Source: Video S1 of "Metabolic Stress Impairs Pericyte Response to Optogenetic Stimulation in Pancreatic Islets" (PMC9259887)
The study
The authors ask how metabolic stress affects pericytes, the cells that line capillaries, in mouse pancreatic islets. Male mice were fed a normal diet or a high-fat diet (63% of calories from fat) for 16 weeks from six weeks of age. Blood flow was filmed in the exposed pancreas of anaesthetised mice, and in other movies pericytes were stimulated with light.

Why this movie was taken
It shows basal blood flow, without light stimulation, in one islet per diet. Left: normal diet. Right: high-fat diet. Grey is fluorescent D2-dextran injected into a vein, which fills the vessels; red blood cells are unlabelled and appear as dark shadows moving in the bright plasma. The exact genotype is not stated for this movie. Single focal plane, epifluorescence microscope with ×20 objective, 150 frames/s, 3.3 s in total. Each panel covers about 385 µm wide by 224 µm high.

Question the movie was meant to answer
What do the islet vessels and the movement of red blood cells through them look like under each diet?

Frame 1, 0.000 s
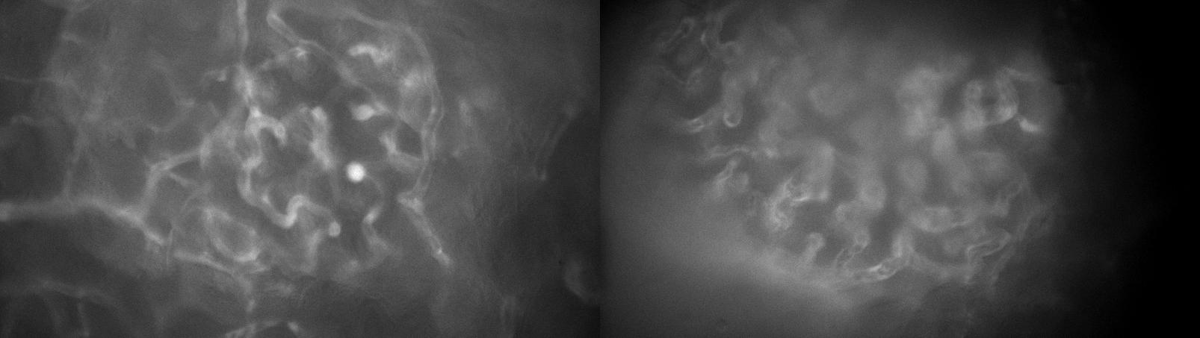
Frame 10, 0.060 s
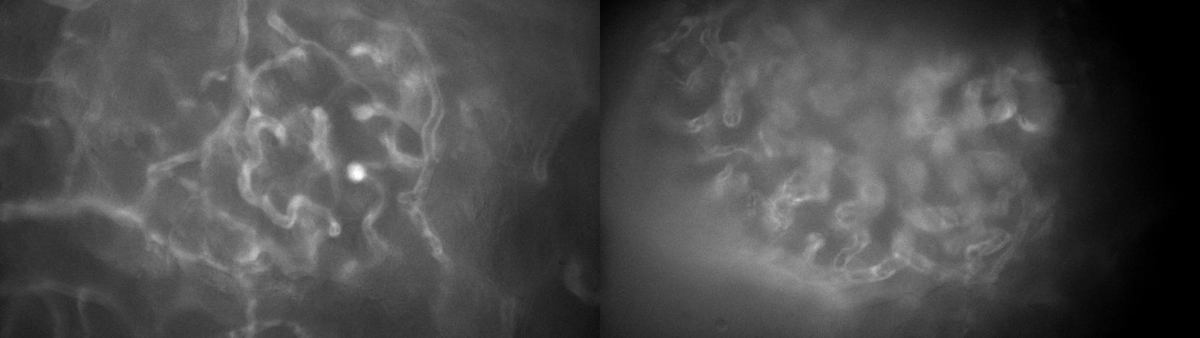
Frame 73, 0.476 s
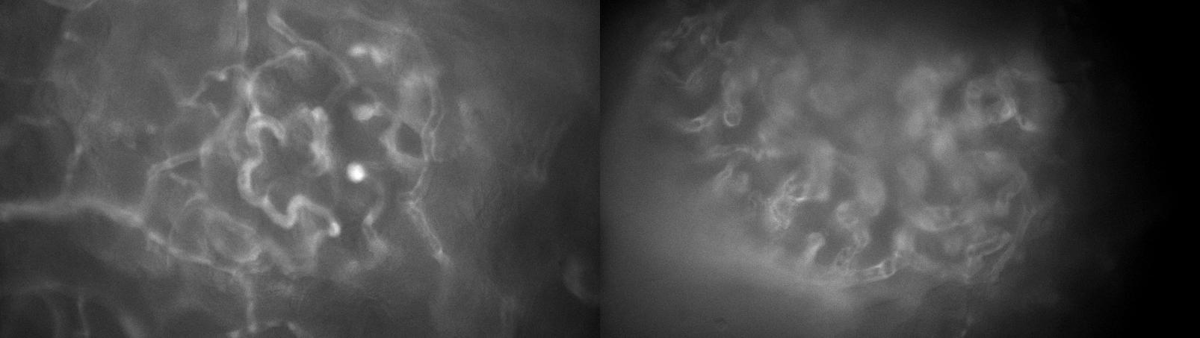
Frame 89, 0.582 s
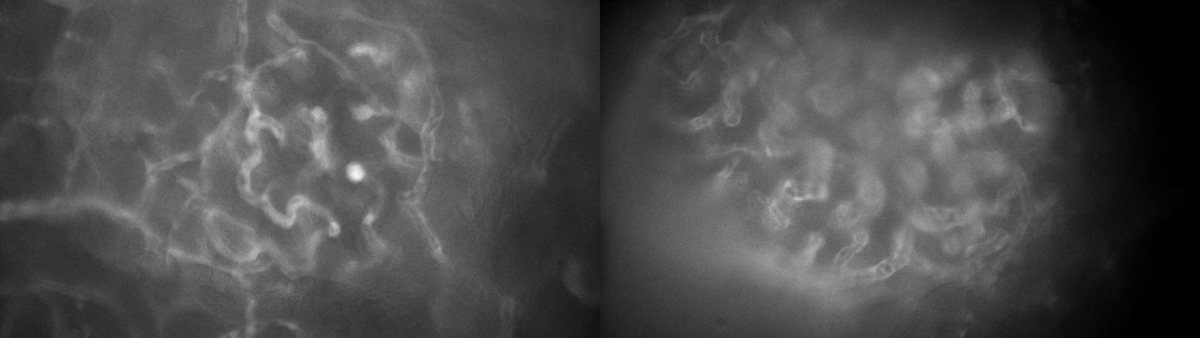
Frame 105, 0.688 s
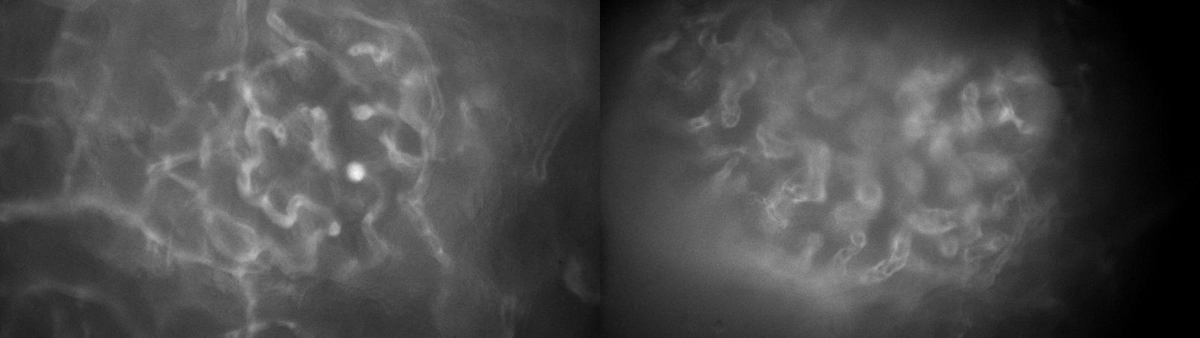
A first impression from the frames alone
One capillary segment nearly stops for about 0.1 s while upstream blood keeps moving, with a dark body at the corner. Seen: cells at 1 to 1.3 mm/s slow from about 0.22 s and creep at about 0.1 mm/s from 0.28 to 0.36 s. They then restart together and a plasma column follows through the lower bend by 0.48 s. The arch and descending limb keep flowing at about 0.6 to 0.8 mm/s, and a dark body about 8 µm long sits at the upstream corner over the same period. Inference: a leukocyte or red-cell clump may divert flow into a side branch for a moment, or a plug may clear farther downstream. Onset and release are faster than known pericyte contraction. If such stalls are common, single-cell traffic would gate islet capillary flow on sub-second scales, without any calibre change.

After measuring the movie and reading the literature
Islet capillary path stalls for 0.1 second
Once, in one normal-diet mouse islet, blood along a winding capillary path about 0.2 mm long slowed almost to a halt for about a tenth of a second and then restarted together, while blood just upstream kept flowing, apparently through a side branch.

The cause of this event is not shown: no plug, cell label or second event is available. What is shown is one near-stop, in one capillary path of one normal-diet islet. A centreline kymograph at 150 frames/s shows red-cell shadows slowing, standing almost still at frames 43-56 and restarting together. Lower-bend speed falls from about 1.05 mm/s to 0.05-0.14 mm/s for about 93 ms, reaches 0.68 by frame 59 and 1.24 by frame 71. Frames are not duplicated, image shift is at most 0.3 pixel, and three neighbouring vessels with usable estimates do not slow.

The event is larger than first described. The same pattern continues through the deeper stretch and the curve beyond, about 200 um in projection. Upstream, the arch slows only partly. A nearly stagnant vessel linking the arch corner with another vessel has its contents pushed backwards at about frames 38-55. The side branch above the stalled path seems to double its speed at frames 43-49. That is weak evidence: correlations are low, the estimate falls to 0.66 and then zero at frames 52 and 55, and similar speeds recur without a stall. Diversion is plausible, not proved.

The dark body at the corner is probably not the cause. Slowing starts at about frame 29 and the body appears at about 44. Cells pass it, and it stretches and splits between connector and limb. Red cells held by the altered flow is the simpler reading (inference).

I favour a cell or packed cells briefly hindering flow downstream. A passive pressure balance between branches remains a serious rival, because no plug was seen and the path ends among blurred overlapping vessels. Pericyte contraction is unlikely given the fast release and lack of visible narrowing, though the unseen part is untested.

Repetition could not be judged in either extra movie, and the high-fat panel moves too much for my detectors. Nothing follows about diet or frequency.

In the passages I read, the source paper uses at least 150 frames per speed and mentions only that stalled vessels were not more numerous after high-fat diet. Figure 2 and the supplement text show no such event. Brief stalls with redistributed flow are known in brain, and branch speeds can fluctuate oppositely. My searches found no sub-second example in a native islet. This is one clear example of a known kind, useful mainly as a warning about averaging.

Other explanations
1. Passive network fluctuation: pressures at the downstream convergence balance for a moment through uneven red-cell loads, with no lodged cell: ~24%. For: the connector is already nearly balanced and drifts both ways; gradual slowing; no plug seen; side-branch speed also varies without a stall. Against: restart from 0.12 to 0.68 mm/s over frames 55-59; only 1 such stop in 3.3 s.
2. Plug at the upstream corner (dark body): ~5%. For: close in time and leaves near release. Against: blood passes it, it appears after slowing starts, and it stretches and splits.
3. Pericyte contraction or sphincter closure: ~5%. Against: no narrowing in the visible part and fast release (~27 ms to 0.68 mm/s). Narrowing outside the visible part is untested.
4. Pulse, breathing or tissue compression: ~1%. Against: neighbouring vessels keep speed, ND shift <=0.3 px, no repetition.
5. Focus, splice or display artefact: <1%. Shadows are sharp while stationary; no duplicate frames.

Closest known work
Nearest: PMC12340613 (opened by keyword): brief spontaneous capillary stalls in mouse cortex, oxygen falling during the stall, flow redistributed around it. Left as new: a single example in a native islet, at 150 frames/s, with cells in the neighbouring branch and connector seen during the stall.
PMC13334891 (review, opened by keyword): up to 3% of capillaries in healthy mouse cortex stalled at any moment, many brief and self-resolving; causes include leukocytes and red-cell aggregates. Same kind; brain.
PMC6750893 (opened by keyword): daughter-branch speeds fluctuate in opposite directions as red cells alternate; supports the passive rival; no near-stop of a path.
PMC6516827 (opened by keyword): high-speed single-cell flow in mouse retina; returned passages describe no such stall.
PMC8142941 (islet mini-review, opened by keyword): no islet capillary stall in the returned passages.
Not opened, search openings only: PMC13351919 (red cells linger in bifurcations), PMC10495839 and PMC8962364 (cortical stalls).

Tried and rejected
Frame-difference dip detector: found the stall but also flagged cell-free plasma gaps, so not used to count stalls. Lag-correlation detector: merged unrelated regions; rejected. Frozen-texture detector with registration gave no output; rerun without registration: known stall first in ND at full rate, other hits are a slow vessel near x~185,y~185 with moving cells, the near-stagnant connector, and moving tissue in HFD and S3. HFD straight-line kymographs show no readable cell tracks. Search for a plug near the deep loop at release found none identifiable. Speeds for the last short stretch (lowB) turn zero or negative in featureless plasma at frames 67-75 and are not used outside the stall. Bottom and right descending vessel speeds are rough and not relied on.

